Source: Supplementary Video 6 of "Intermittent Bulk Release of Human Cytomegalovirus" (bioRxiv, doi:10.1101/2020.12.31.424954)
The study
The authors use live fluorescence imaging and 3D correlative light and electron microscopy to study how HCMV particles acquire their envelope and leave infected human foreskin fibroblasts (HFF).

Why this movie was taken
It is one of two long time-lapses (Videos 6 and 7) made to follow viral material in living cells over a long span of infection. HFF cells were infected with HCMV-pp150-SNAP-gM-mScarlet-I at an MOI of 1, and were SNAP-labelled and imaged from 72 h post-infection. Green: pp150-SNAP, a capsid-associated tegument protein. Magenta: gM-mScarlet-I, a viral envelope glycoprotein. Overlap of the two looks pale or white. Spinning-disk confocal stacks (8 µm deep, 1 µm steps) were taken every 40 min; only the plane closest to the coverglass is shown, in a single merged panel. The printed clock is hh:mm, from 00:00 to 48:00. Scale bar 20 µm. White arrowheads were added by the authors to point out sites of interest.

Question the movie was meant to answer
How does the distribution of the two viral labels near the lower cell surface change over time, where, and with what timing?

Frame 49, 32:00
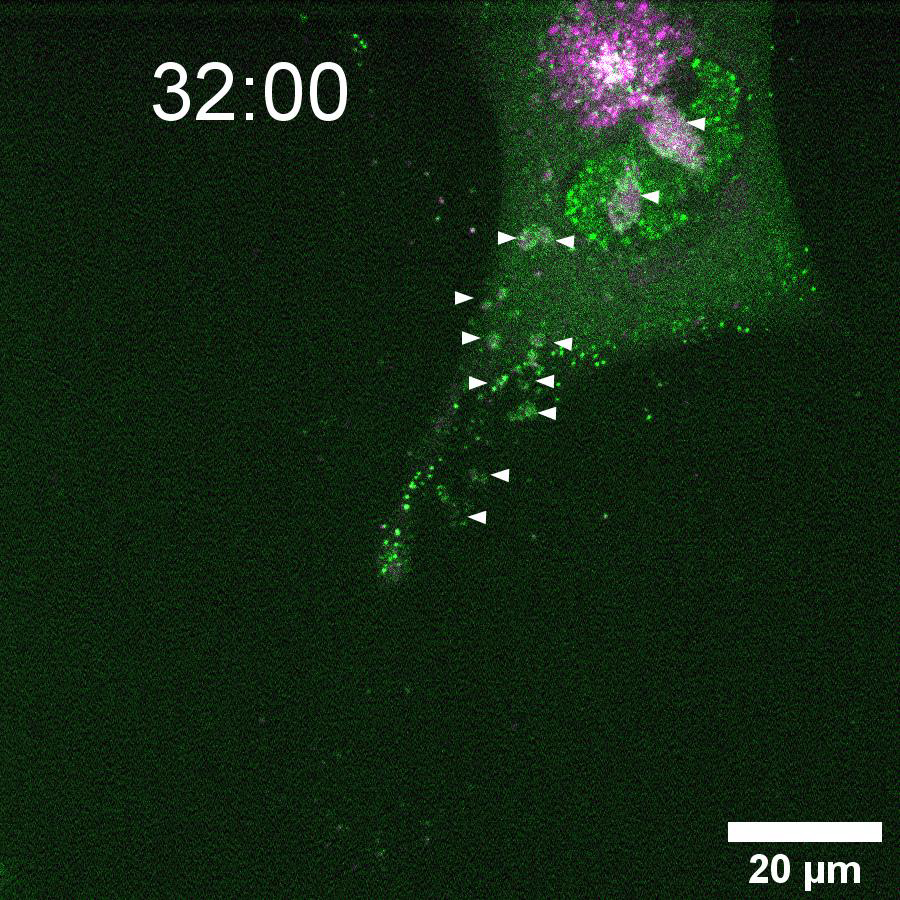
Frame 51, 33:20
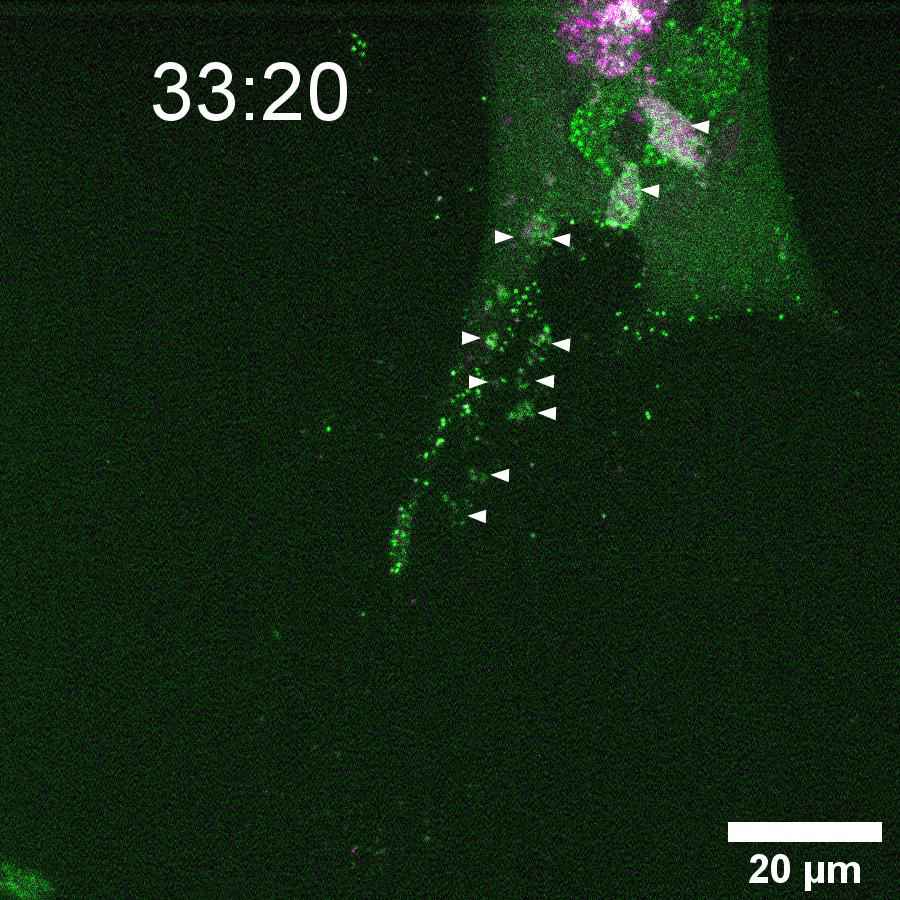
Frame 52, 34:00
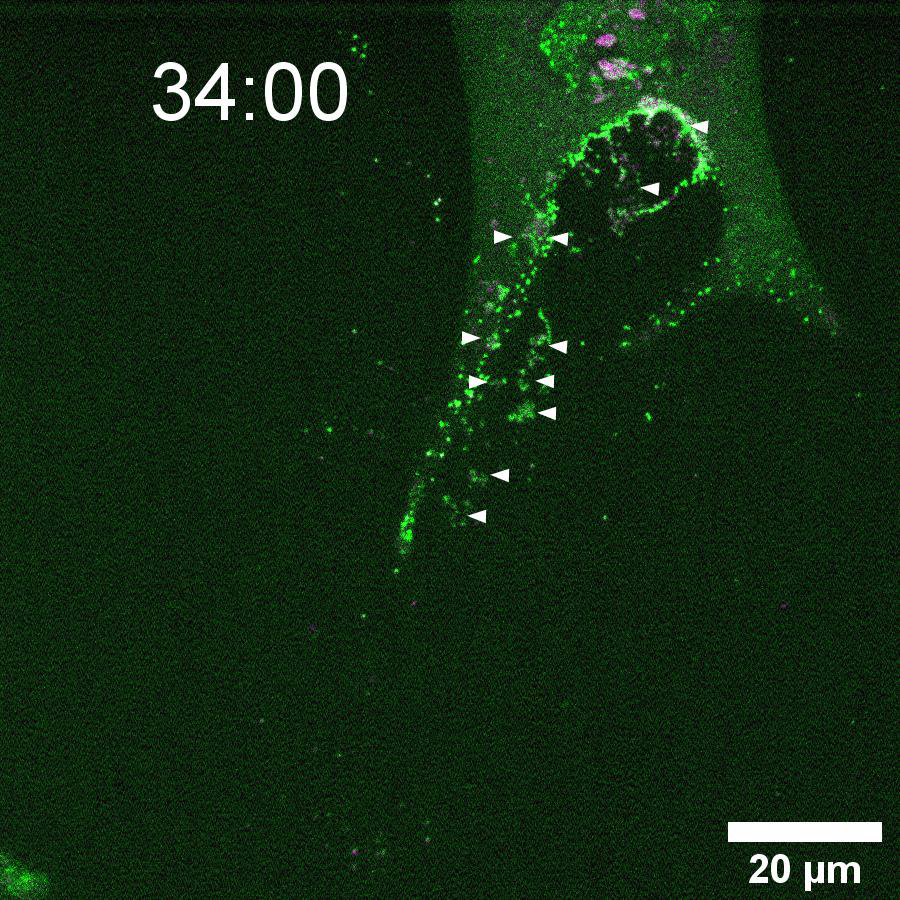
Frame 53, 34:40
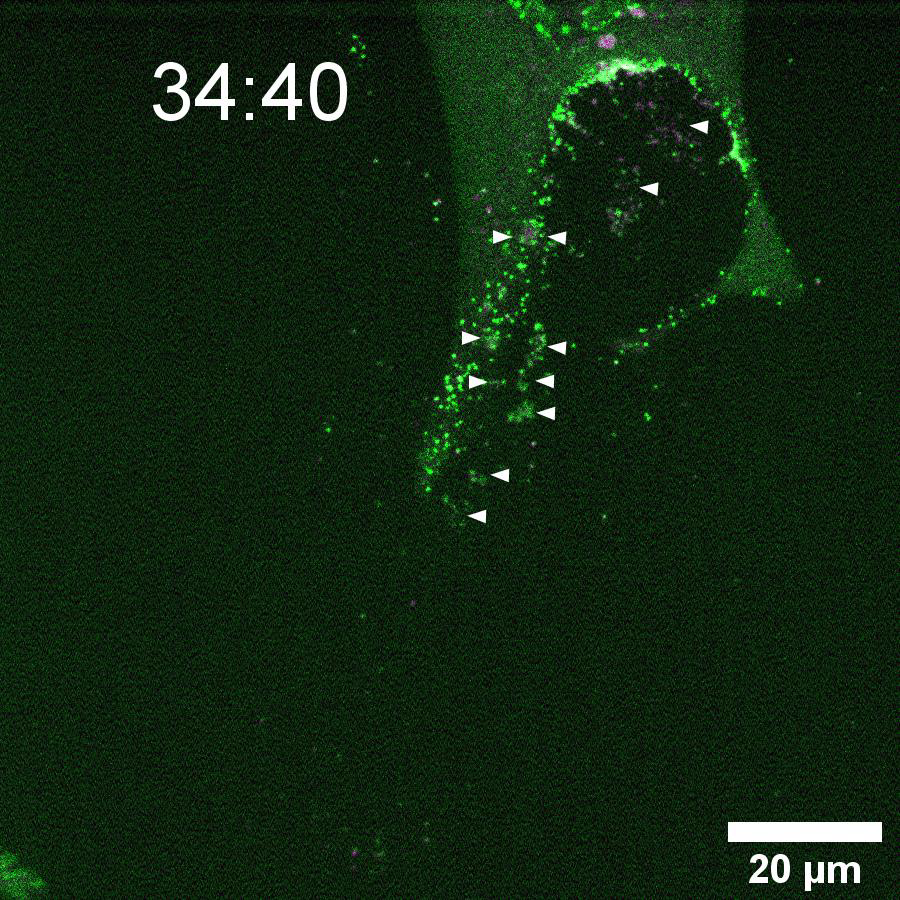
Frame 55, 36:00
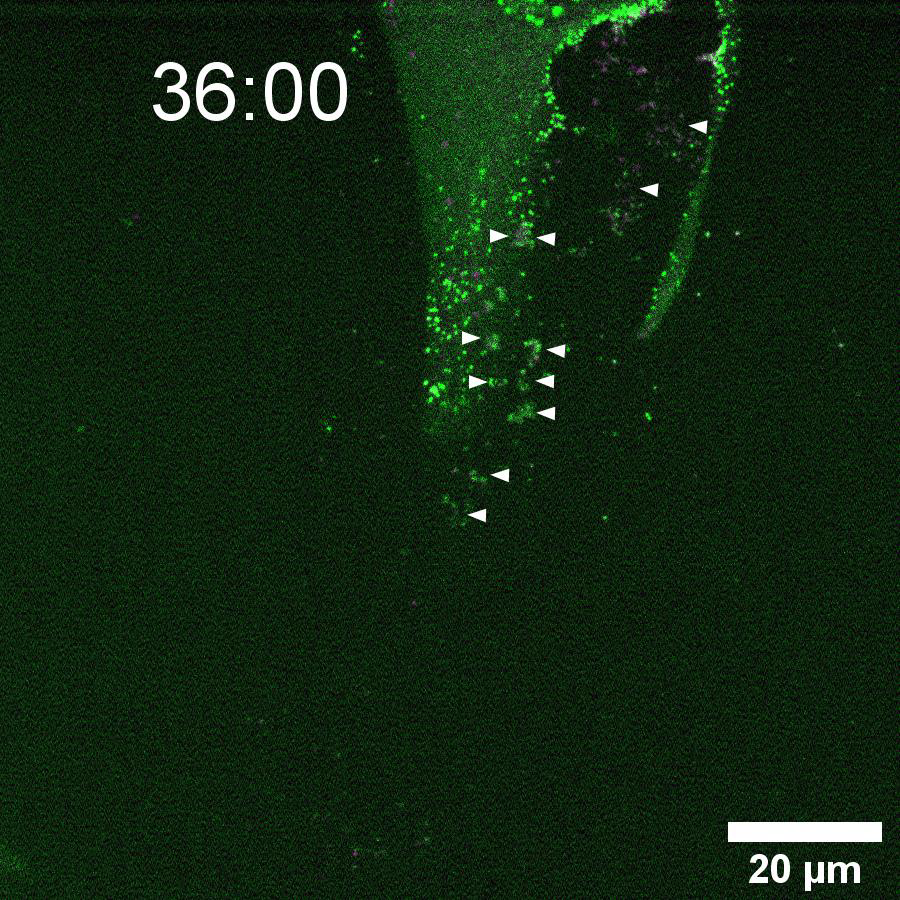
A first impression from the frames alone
The rear edge gives way along the footprint of the two newest virus deposits. Seen: a notch opens in the rear edge at 32:40 and reaches the lower end of the 11 µm deposit by 33:20. By 34:00 it has run about 22 µm further, through both large deposits. It then slows to about 6 µm per interval once past them. Its border is scalloped and lined with pp150, with strands running back to remnants. Cell margin on either side of the notch stays in place. Inference: basal patches where bulk material was inserted may lack integrin adhesions or cortical actin, so the rear peels preferentially there, while virus bridges pin the points between scallops. Virus delivery would then influence how the cell detaches. An ordinary rear-release event that happened to cross the deposits is the plain alternative, and this is one cell.

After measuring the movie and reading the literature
Rear tear crosses virus patches, guidance not shown
In one infected cell a gap opened in the rear edge away from the two largest virus patches and then swept over both, leaving little of their signal behind; comparison with shifted dummy patches does not show that the patches steered the tear.

What would settle this is missing: no adhesion or actin marker, no measure of the gap to the glass, and only one tear in one cell. Guidance by virus deposits is therefore untested in mechanism, and the one positional test possible does not show it.

The event is real. As the infected fibroblast moves out of the field, a notch opens in its rear at 32:40, touches large patch A at 33:20, passes A and part of B by 34:00 and all of B by 34:40. Its border is scalloped and rich in pp150, with strands to remnants. The rates need correcting: about 11, 9-10, 14, then 6.5-8 µm per interval, not a 22 µm jump. The first step was almost free of virus signal and the second mostly so, and an 8.3 µm step recurs later.

I shifted the two patches to about 200-350 positions equally far from the edge. At 34:00, 21-27% of these dummies were uncovered as much as the real patches. By 34:40 only 5-7% were, which leans towards guidance, as do most depth-matched bins, though not with a coarser mask. The dummies overlap and the patches lie on the notch axis, so geometry could explain the lean. Against guidance, a small patch pair on the notch border stays covered to at least frame 56, several older patches lie under the strip released last, a strand holds on to A, and in Video 7 similar patches persist for hours without a tear.

A physical basis is plausible. The authors' electron microscopy shows a vesicle-filled space under a cell, and Fig S9A shows gM patches interrupted by dark elongated voids that look like adhesions, as if virus material filled the spaces between contacts. That reading is inference. Fibroblast rear release is described as irregular and abrupt, and that is enough to explain this movie.

One measurement qualifies the authors' statement that patches left behind show most material is not cell-associated. A and B lose 80-90% of their gM signal within two frames of edge passage, and small pair C nearly all by frame 60; three other sites do not collapse on exposure. So this holds for 3 of 6 sites. Rim gM rises about threefold but accounts for at most a third of the loss and may include assembly-compartment material. Off-cell specks do not dim. Whether the missing material was carried off, dispersed, or still in the cell is not shown. The authors' z-stacks from 32:40 to 35:20 could decide this; guidance needs many tears with an adhesion marker.

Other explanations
(1) Deposits weaken contact and guide the tear, about 15%. For: 5-7% placebo result by frame 53 and depth-matched bins; EM of a vesicle-packed space between cell and substrate (Video 1; Fig 1F); Fig S9A shows gM patches on the lower membrane cut by dark elongated voids shaped like adhesions, suggesting virus material fills the gaps between contacts (my inference, no adhesion stain). Against: 21-27% placebo result at the key step, start elsewhere, C not peeled, strand held on A, no tear in Video 7.
(2) Deposits mainly anchor the edge, about 7%. For: strands, scallops, C. Against: A and B crossed in one or two frames.
(3) Focus shift or display artefact, under 3%: off-cell specks steady.
(4) A and B partly still in the cell or in membrane pockets when the edge passed: compatible with any of the above and would explain their signal loss; not resolvable in one plane.

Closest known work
Nearest: PMC9352052 (passages read), the published source; EVAs left behind by moving cells is the same. New here: the time course of one tear over two EVAs, a placebo test, and the residual signal at six sites. 
PMC10881163 (passages read): abstract states fibroblasts migrate with irregular, abrupt retractions of a narrow trailing edge; same kind of event, no virus. 
PMC10883806 (passages read): HSV-1 accumulates at preferential egress sites; no effect on detachment in those passages. 
PMC12510583 (passages read): virus-induced migrasomes on retraction fibres; a different structure. 
PMC10470750 (listing only): HCMV US21 stimulates migration and adhesion. 
Searches for deposits guiding rear release gave no match.

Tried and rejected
Depth-matched exposure: depends on masks, not decisive. Placebo shifts: 21-27% at frame 52, 5-7% by 53, not decisive. Automatic notch-top tracking failed where masks had holes; only values agreeing with overlays used. Nucleus template matching: correlation 0.36-0.43 at the event, and zero shifts before it may be locked to static deposits; not used. The generalisation 'most deposit material leaves with the cell' was narrowed: abrupt loss in 3 of 6 sites. Focus or bleaching as cause of loss: rejected. Video 7 as replicate: no tear.

